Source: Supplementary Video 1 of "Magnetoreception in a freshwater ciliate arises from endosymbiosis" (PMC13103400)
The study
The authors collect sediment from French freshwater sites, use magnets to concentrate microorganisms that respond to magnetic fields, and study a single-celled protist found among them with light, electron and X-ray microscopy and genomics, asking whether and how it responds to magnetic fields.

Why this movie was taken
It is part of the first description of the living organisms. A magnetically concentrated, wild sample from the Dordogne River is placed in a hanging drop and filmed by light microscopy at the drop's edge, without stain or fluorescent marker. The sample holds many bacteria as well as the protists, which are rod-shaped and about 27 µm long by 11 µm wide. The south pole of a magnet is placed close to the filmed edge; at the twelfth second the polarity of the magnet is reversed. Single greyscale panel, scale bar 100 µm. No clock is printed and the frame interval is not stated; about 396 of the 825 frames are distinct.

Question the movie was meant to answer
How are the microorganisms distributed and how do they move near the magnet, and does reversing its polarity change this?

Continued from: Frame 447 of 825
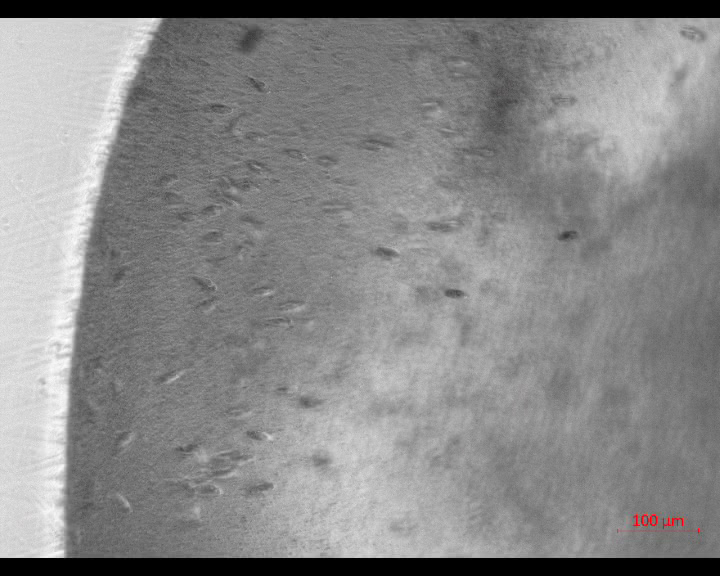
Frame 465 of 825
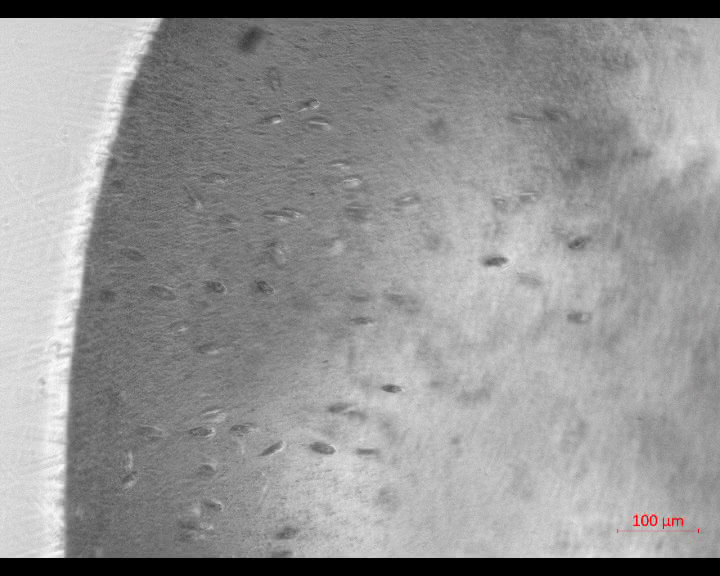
The protists' departure is now a sustained, dispersing stream, which fits individual motile cells holding magnetic headings. Three that can be followed, starting at different distances from the meniscus, each progress steadily about 130 to 150 µm inward. Allowing for the longer interval, that roughly matches the earlier leaders, so the late followers are apparently not intrinsically slow. The tight group near the edge also strings out, and one protist gains about 45 µm while its oblique axis turns closer to perpendicular, as magnetic realignment predicts.

The contrary cell first stays almost fixed, still tilted, then creeps about 13 µm inward as a neighbour draws level from far behind. Opposite polarity with strong swimming therefore now seems less likely; weak propulsion against a fading counterflow, or a late reversal, fits better.

The remaining strand, probably bacterial, moves roughly 100 µm inward and drifts along the edge while becoming more diffuse. Some protists linger near the meniscus, at least one nearly parallel to it, so departure remains incomplete.

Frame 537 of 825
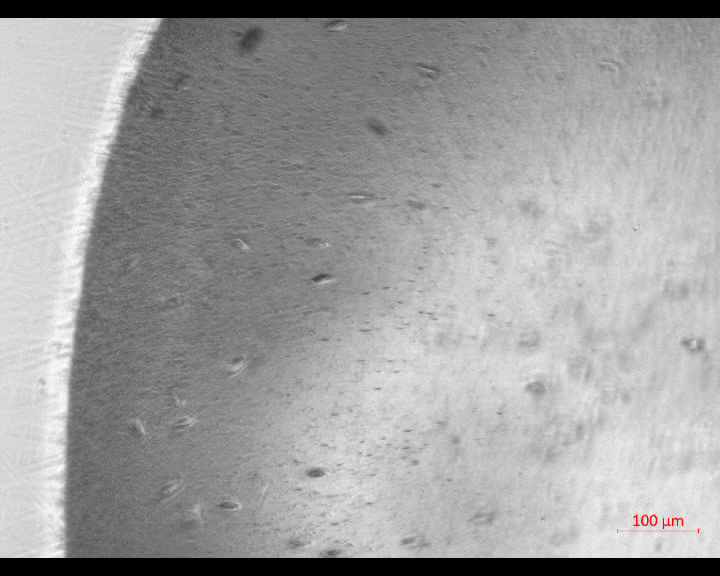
The protists' departure is now nearly complete, and sustained individual swimming accounts for it better than shared flow. The near-edge crowd thins to a few scattered cells while others stream inward. Over the second half of the interval, one dark protist covers roughly 300 µm in nearly equal steps, while another, starting nearer the meniscus, covers about 170 µm just as steadily. The faster cell rocks its axis from side to side along an almost straight course, supporting helical swimming around a magnetically held heading. Several stragglers lie oblique or nearly parallel to the meniscus, so some remain poorly aligned.

The last dense strand, probably bacterial, disperses and leaves view. In its wake, many small dashes, roughly 10 µm long, become distinct with axes mostly across the meniscus. They are probably large magnetotactic bacteria, leaving late or coming into focus. They, too, travel away from the meniscus, typically about 3 µm per frame, so small and large swimmers share the same heading, as expected of cells steered by one field.

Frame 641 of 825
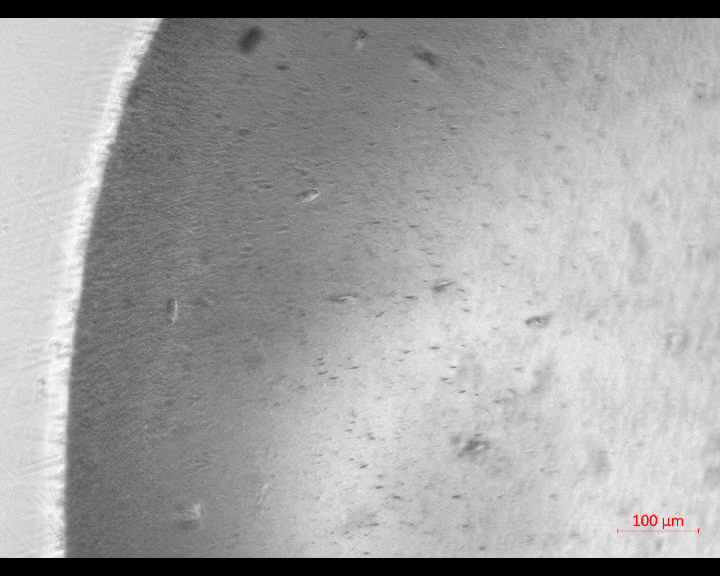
The magnet side is now almost cleared of protists, because many stragglers have also turned and left. Of the poorly aligned group near the edge, several settle across the meniscus and advance roughly 250 µm, a trailing cell closing on its leader. One more advanced protist covers about 450 µm in nearly even steps, while two bodies, probably debris, stay fixed, again favouring sustained self-propulsion.

Alignment can lapse. One protist almost stalls, tilts, then resumes inward on a course closer to perpendicular. Another leaves its inward heading, shifts about 75 µm along the edge and slows as its axis swings back. A third, parallel to the meniscus, appears to travel about 100 µm along it late in the interval. Spontaneous turning against magnetic torque, or weak magnetisation, could explain these detours.

The small dashes, probably large magnetotactic bacteria, remain abundant and share the across-meniscus axis, now also distinct closer to the edge. Well over nine in ten of the movements that can be followed are directed inward, at about 3 µm per frame, so the bacteria hold the reversed heading more uniformly than the protists do.

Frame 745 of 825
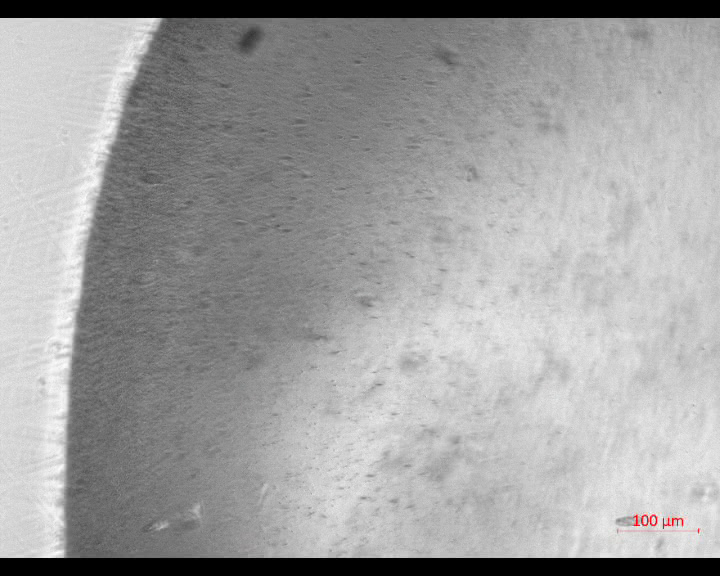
The bacteria suddenly turn round together and swim back toward the meniscus, the signature of a second field reversal, although only one is mentioned in the background. Until about frame 660 the small dashes travel inward. Around frame 665 many are caught oblique or parallel to the edge, and by frame 673 they lie across it again and nearly all move back the way they came, at about 2 to 2.5 µm per frame. A whole population turning within roughly eight frames, wherever each cell happens to be, fits magnetic torque; oxygen seeking or circulating flow would not synchronise them like this.

The protists respond less uniformly. One, hovering nearly parallel to the meniscus, swings across it at about frame 669 and then swims about 130 µm toward the edge. Another continues inward for some frames before it, too, turns back. Two move against the majority. A blurred protist approaches the meniscus while the bacteria are still leaving, reaches a piece of fixed debris, and apparently the same cell then emerges and swims several hundred micrometres inward. The protist lying parallel to the edge also turns inward. Opposite magnetic polarity would explain moving the wrong way under both fields, but free turning of weakly steered cells remains possible.

Few protists are in view by the end, so their return has barely begun.

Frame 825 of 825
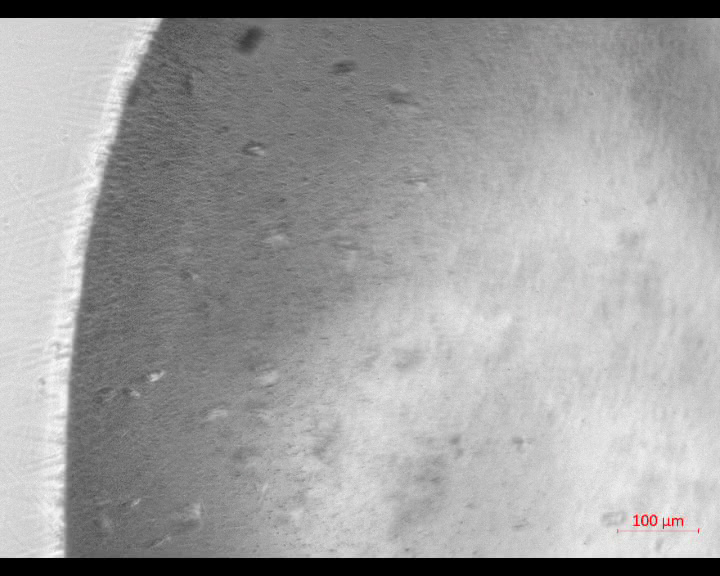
The protists now join the bacteria in returning to the magnet side, which strengthens the case that the field has been reversed a second time. Nearly all movements that can be followed, large and small cells together, are directed toward the meniscus. Several protists come back from different starting points, some covering about 150 to 200 µm in fairly steady steps. One first heads inward, swings nearly parallel to the edge, then travels roughly 80 µm back, the turn-then-swim sequence expected when magnetic torque rotates a self-propelled cell. It turns well after the small dashes did, so protists vary in how promptly they follow the field.

Behind them, from about frame 790, a dark front re-enters from the interior on the curved-edge side, where the last dense strand had left. It is probably the dense bacterial population returning, with the last cells to leave among the first back, as expected if each swimmer simply reverses its heading.

Oxygen seeking after loss of the field, or return flow, fits this coordinated turnaround less well. One distant protist apparently moves back and forth, so steering is still not absolute.

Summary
This hanging drop holds two kinds of swimmer, both apparently steered by the field: large protists and a far denser population, probably magnetotactic bacteria. In known magnetotactic cells, magnetic torque sets the heading and motility supplies the thrust.

From frames 1 to 313 the bacteria are packed in a dark rim at the meniscus, and protists crowd beside them while individuals swim out, turn and return. From about frame 317 the protists turn, and by 349 most movements lead away from the magnet, with the dense population following. By frame 369 it is detaching from the meniscus as a dark band, which becomes a plume and has mostly left by frame 437. Late protists and many small bacteria stream after it until about frame 660. Around frame 665 the small bacteria turn together and swim back, protists return less uniformly, and a dark front re-enters from about frame 790. There is no clock, but if the first turn marks the stated twelfth second, the file runs at about 25 frames per second and the second turn comes at about 26 to 27 seconds.

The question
The movie answers clearly for distribution and collective movement, but only partly for mechanism. Before reversal, protists crowd at the south-pole side, with runs toward the edge more frequent than runs away and axes loosely across the meniscus (frames 1 to 313), as a north-seeking population would. Afterwards most turn across the meniscus and swim away (317 to 359), the dense population leaves (369 to 437), and stragglers follow (447 to 660). Protists passing nearly fixed bodies favour self-propulsion over flow. Turning before departure implies a net magnetic moment with a preferred polarity. The second shared turn (about frame 665) repeats the test in the opposite sense and makes oxygen preference a poor explanation, but a second field reversal is inferred, not documented. Local flow may contribute; the magnetic source remains invisible.

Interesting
1. Bacteria turn more uniformly than protists. At the second turn the small dashes flip within about eight frames, whereas protists turn over tens of frames, and at least one appears to swim against the majority before and after it (frames 643 to 700). Magnetic moments and drag may differ, or some protists may have opposite polarity. I am confident of the spread, unsure of the cause. Measuring U-turn times and headings of isolated cells at known field strengths, then imaging their magnetic crystals, would test this.

2. Some advancing protists rock their axes from side to side (frames 359, 385 and 537). This could be helical swimming around a magnetically held heading; I am moderately confident. High-speed three-dimensional tracking with and without a field, plus imaging of flagella, would test it.

3. The dense population leaves as a lobed plume, while a speck ahead moves back toward the meniscus (frames 411 to 421). Confined magnetotactic bacteria pressed toward a wall by a field are known to form plumes and convection cells (PMC7419309). Mass swimming may likewise drive return flow that hinders protists here; this is tentative, because neighbouring bodies move differently and the speck could swim. Tracer beads, with bacteria diluted or removed, would separate flow from swimming.

